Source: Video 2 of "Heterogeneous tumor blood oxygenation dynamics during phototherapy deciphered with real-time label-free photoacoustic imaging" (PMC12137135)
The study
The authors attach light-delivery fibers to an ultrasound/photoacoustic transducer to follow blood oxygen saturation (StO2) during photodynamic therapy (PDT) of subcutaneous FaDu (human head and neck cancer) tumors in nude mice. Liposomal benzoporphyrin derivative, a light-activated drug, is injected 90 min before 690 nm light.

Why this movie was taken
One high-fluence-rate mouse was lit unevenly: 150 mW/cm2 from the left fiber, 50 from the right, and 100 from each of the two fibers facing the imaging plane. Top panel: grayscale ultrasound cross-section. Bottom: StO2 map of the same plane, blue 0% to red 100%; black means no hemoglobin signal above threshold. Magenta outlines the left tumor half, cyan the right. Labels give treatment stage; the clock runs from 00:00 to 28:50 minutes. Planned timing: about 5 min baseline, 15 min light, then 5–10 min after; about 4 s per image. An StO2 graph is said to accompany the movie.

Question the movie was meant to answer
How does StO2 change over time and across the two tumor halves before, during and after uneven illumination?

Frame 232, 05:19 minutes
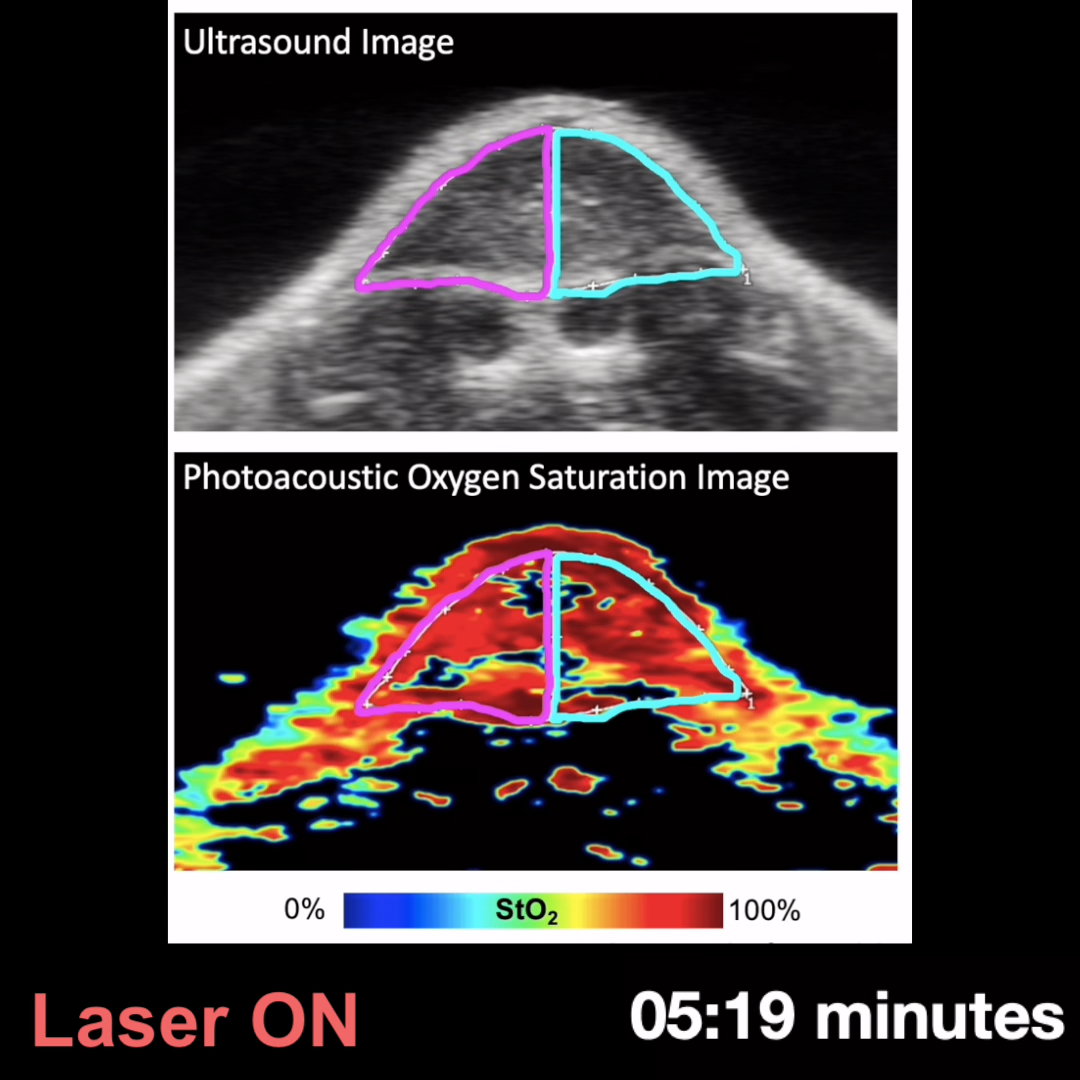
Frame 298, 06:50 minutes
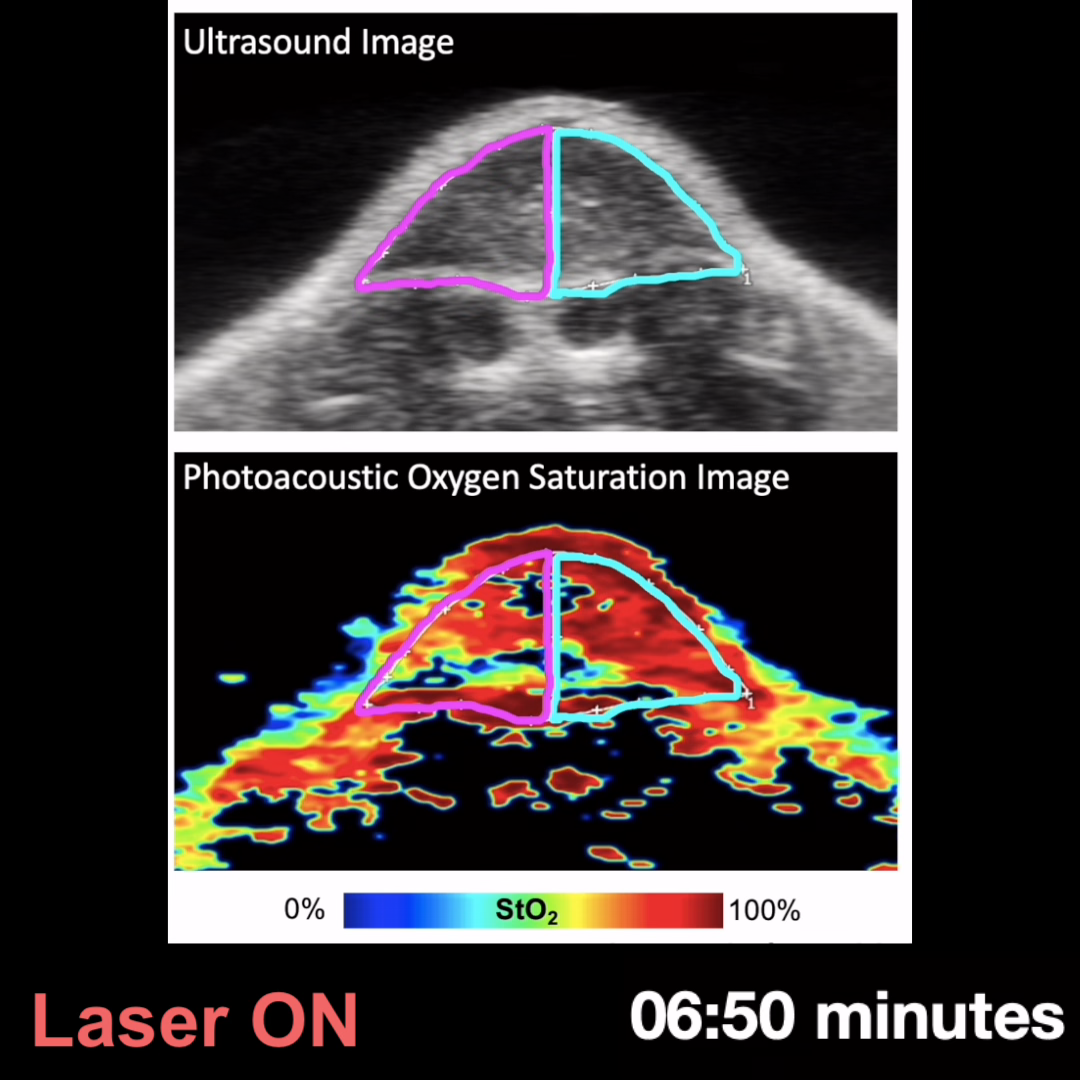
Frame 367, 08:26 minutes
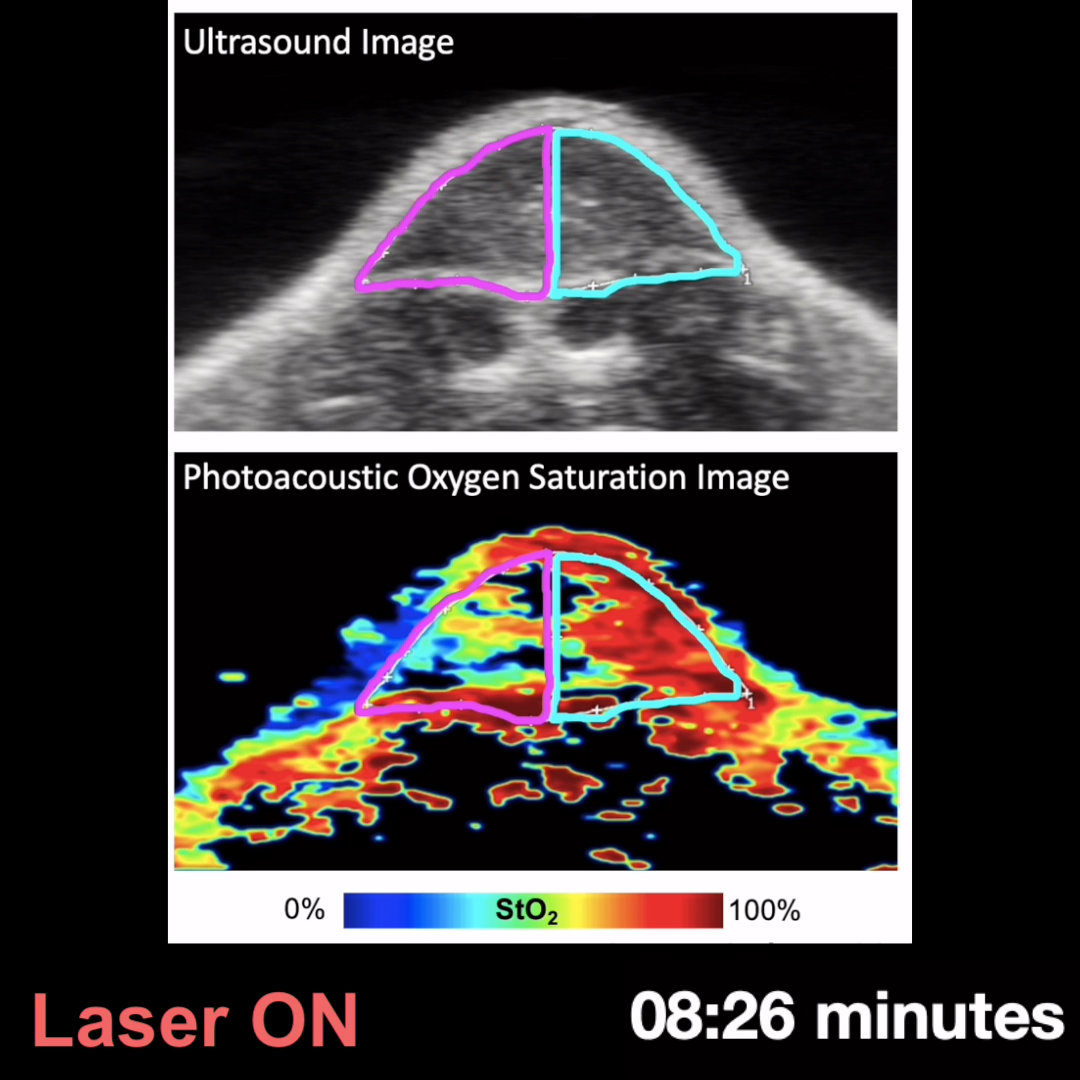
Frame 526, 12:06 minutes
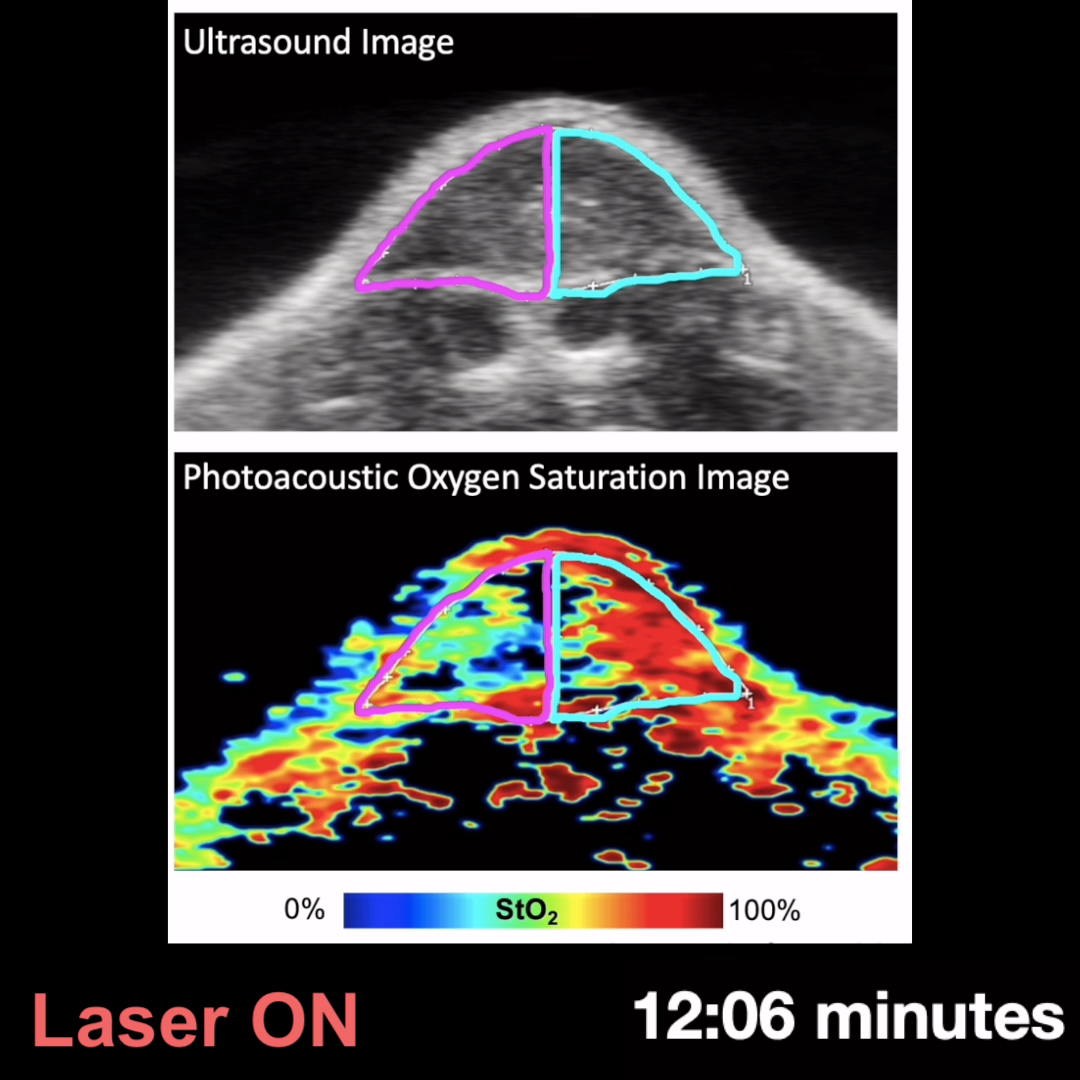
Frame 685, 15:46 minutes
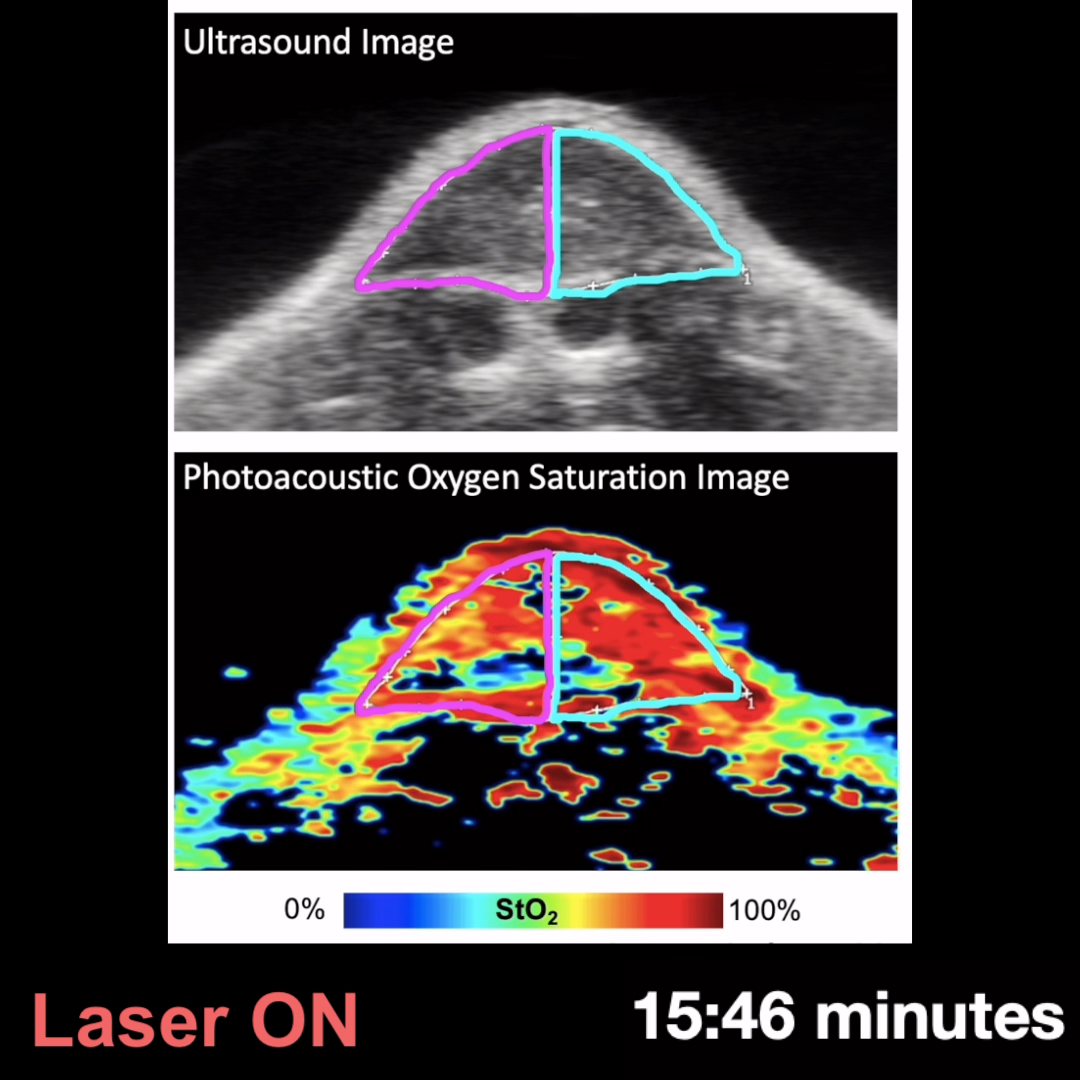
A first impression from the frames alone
The low-saturation zone crosses the midline and stops at a steep edge inside the right half. Frames: at about 09:40–12:06 the inner upper right half falls to about 55% while tissue a short way farther out stays high. The edge lies inside the right half, not on the drawn midline, and changes over a short distance. Established: diffuse light in tissue should grade smoothly, and hemoglobin unloads steeply once oxygen pressure falls into the middle of its dissociation curve. Inference: the edge may mark where consumption overtakes delivery, a threshold response to a smooth light gradient, or it may be the border between two vascular territories. A threshold front should move with fluence rate; a vascular border should not.

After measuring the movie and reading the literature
A sharp oxygen border inside a treated tumor
In one unevenly lit mouse tumor, the zone of blood-oxygen loss crossed the midline and ended about half a millimetre into the dimmer-lit half, at a border about one millimetre wide, but its cause could not be determined from the movie.

What cannot be tested comes first: the cause. Swapping the fibers, measuring fluence inside the tumor and mapping vessels or drug before light would be needed, and none is in these files. The count is one tumor.

The observation itself stands. Decoded through its own colour bar, the oxygen-poor zone on the brighter-lit left crosses the drawn midline and ends inside the right half. At mid-depth StO2 climbs from about 32% to 78% in 0.8 mm. Fits place the edge 0.56-0.64 mm right of the midline, 0.7-1.05 mm wide, at 9.5-12 min. Tissue motion is under a pixel then. "About 55%" is a strip average over a steep slope.

The edge looks as if it advances, stops for two minutes and retreats. That is less special than it seems. Scaling one fixed spatial pattern up and down, using the left half alone to set the scale, predicts the mid-band 50% contour within 4 px from 9.5 to 11.5 min. A steep pattern passing through its minimum pauses by itself. Fixed scaling does fail for the earlier left-to-right ramp and for the upper band's faster retreat, so some real spread or uneven timing remains.

The first reader offered a threshold response or a vascular border. Neither is established. A rough light estimate, with assumed optical values, makes fluence almost flat across the edge while the oxygen drop differs about threefold; with the left fiber alone it would still be only 1.16-1.58-fold. The hemoglobin argument is weak, since saturation is nearly oxygen content and should follow consumption over flow. Favouring a local supply or drug difference, a tumor from the paper's evenly lit low-rate group also loses oxygen mainly on one side (Fig. 4c). Against it, the mid-depth tissue had no border before light, better-oxygenated pixels dropped slightly more (r 0.32), and the right half, called poorly perfused by post-treatment lectin, stayed oxygenated.

The one other movie opened, without deliberate power skew, shows steep edges too, moving through a tumor that almost fully depletes. Steepness is thus not special to skewed light. Signal dropouts on the low side and a near-100% ceiling may sharpen the edge.

The paper prints the edge in Fig. 6g without comment, averages it in Fig. 6b, and already explains heterogeneity by vessels, drug and optics. Light thresholds and depletion are published. What remains new is a measured border in one animal.

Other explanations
1. Threshold or flow-collapse response to a smooth, stationary light field, about 30%.
For: inner strip collapses within a minute; early ramp is not a scaled fixed pattern; a light-intensity threshold for anoxia is published (PMC10222680).
Against: StO2 is nearly blood oxygen content, so steady extraction should rise about linearly with consumption; the hemoglobin curve alone sharpens oxygen pressure, not saturation (inference). The fixed pattern neither excludes nor requires this rival.

2. Beam edge, shadow or light gradient alone, about 10%.
For: internal fluence not measured. With the left fiber alone the fluence ratio between x 575 and 620 would be 1.16-1.58.
Against: with both side fibers it is 0.95-1.05 for assumed attenuation 0.2-0.6/mm, against a drop ratio near 3.3. Fibers stood 22.5-25 mm away in gel.

3. Measurement sharpening, about 10% as main cause, likely contributor.
For: dropouts on the low side, ceiling, non-negative unmixing, red plateau.
Against: intermediate values are continuous across the edge.

4. Motion or splice: rejected.

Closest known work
Nearest: PMC12137135, the source (opened). Same data, maps and half averages, heterogeneity and its likely causes. Left as new: the measured position, width and time course of one border.

PMC10222680 (opened, passages): intensity threshold above which consumption exceeds supply. Same concept; singlet-oxygen kinetics, no spatial border.

PMC2150183 (opened, passages): fluence-rate-dependent oxygen loss in mouse tumors, recovery during low-rate light possibly from drug bleaching. Electrode data, no map.

PMC12946672 (opened, passages): saturation maps during vascular photodynamic therapy with ROI averages; no border measurement in the passages read.

PMC7353010, PMC2362794 (search abstracts only): flow loss during light; acute benzoporphyrin vessel damage.

Seven searches (17-19, 25, 26, 28, 29) showed no report of such a border, but match only open titles and abstracts.

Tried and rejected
My own first reading, that the edge's two-minute pause is a distinctive arrest, is withdrawn: scaling a fixed pattern predicts it. A first colour lookup was spoiled by the StO2 label and replaced. The other movie's first decode failed and was redone (then 20). The last parts of a check crashed and were redone in a check. Sigmoid fits that latched onto the left ramp were not used. No B-mode step was found at the edge. Half-drop times could not separate a wave from scaling on the right.

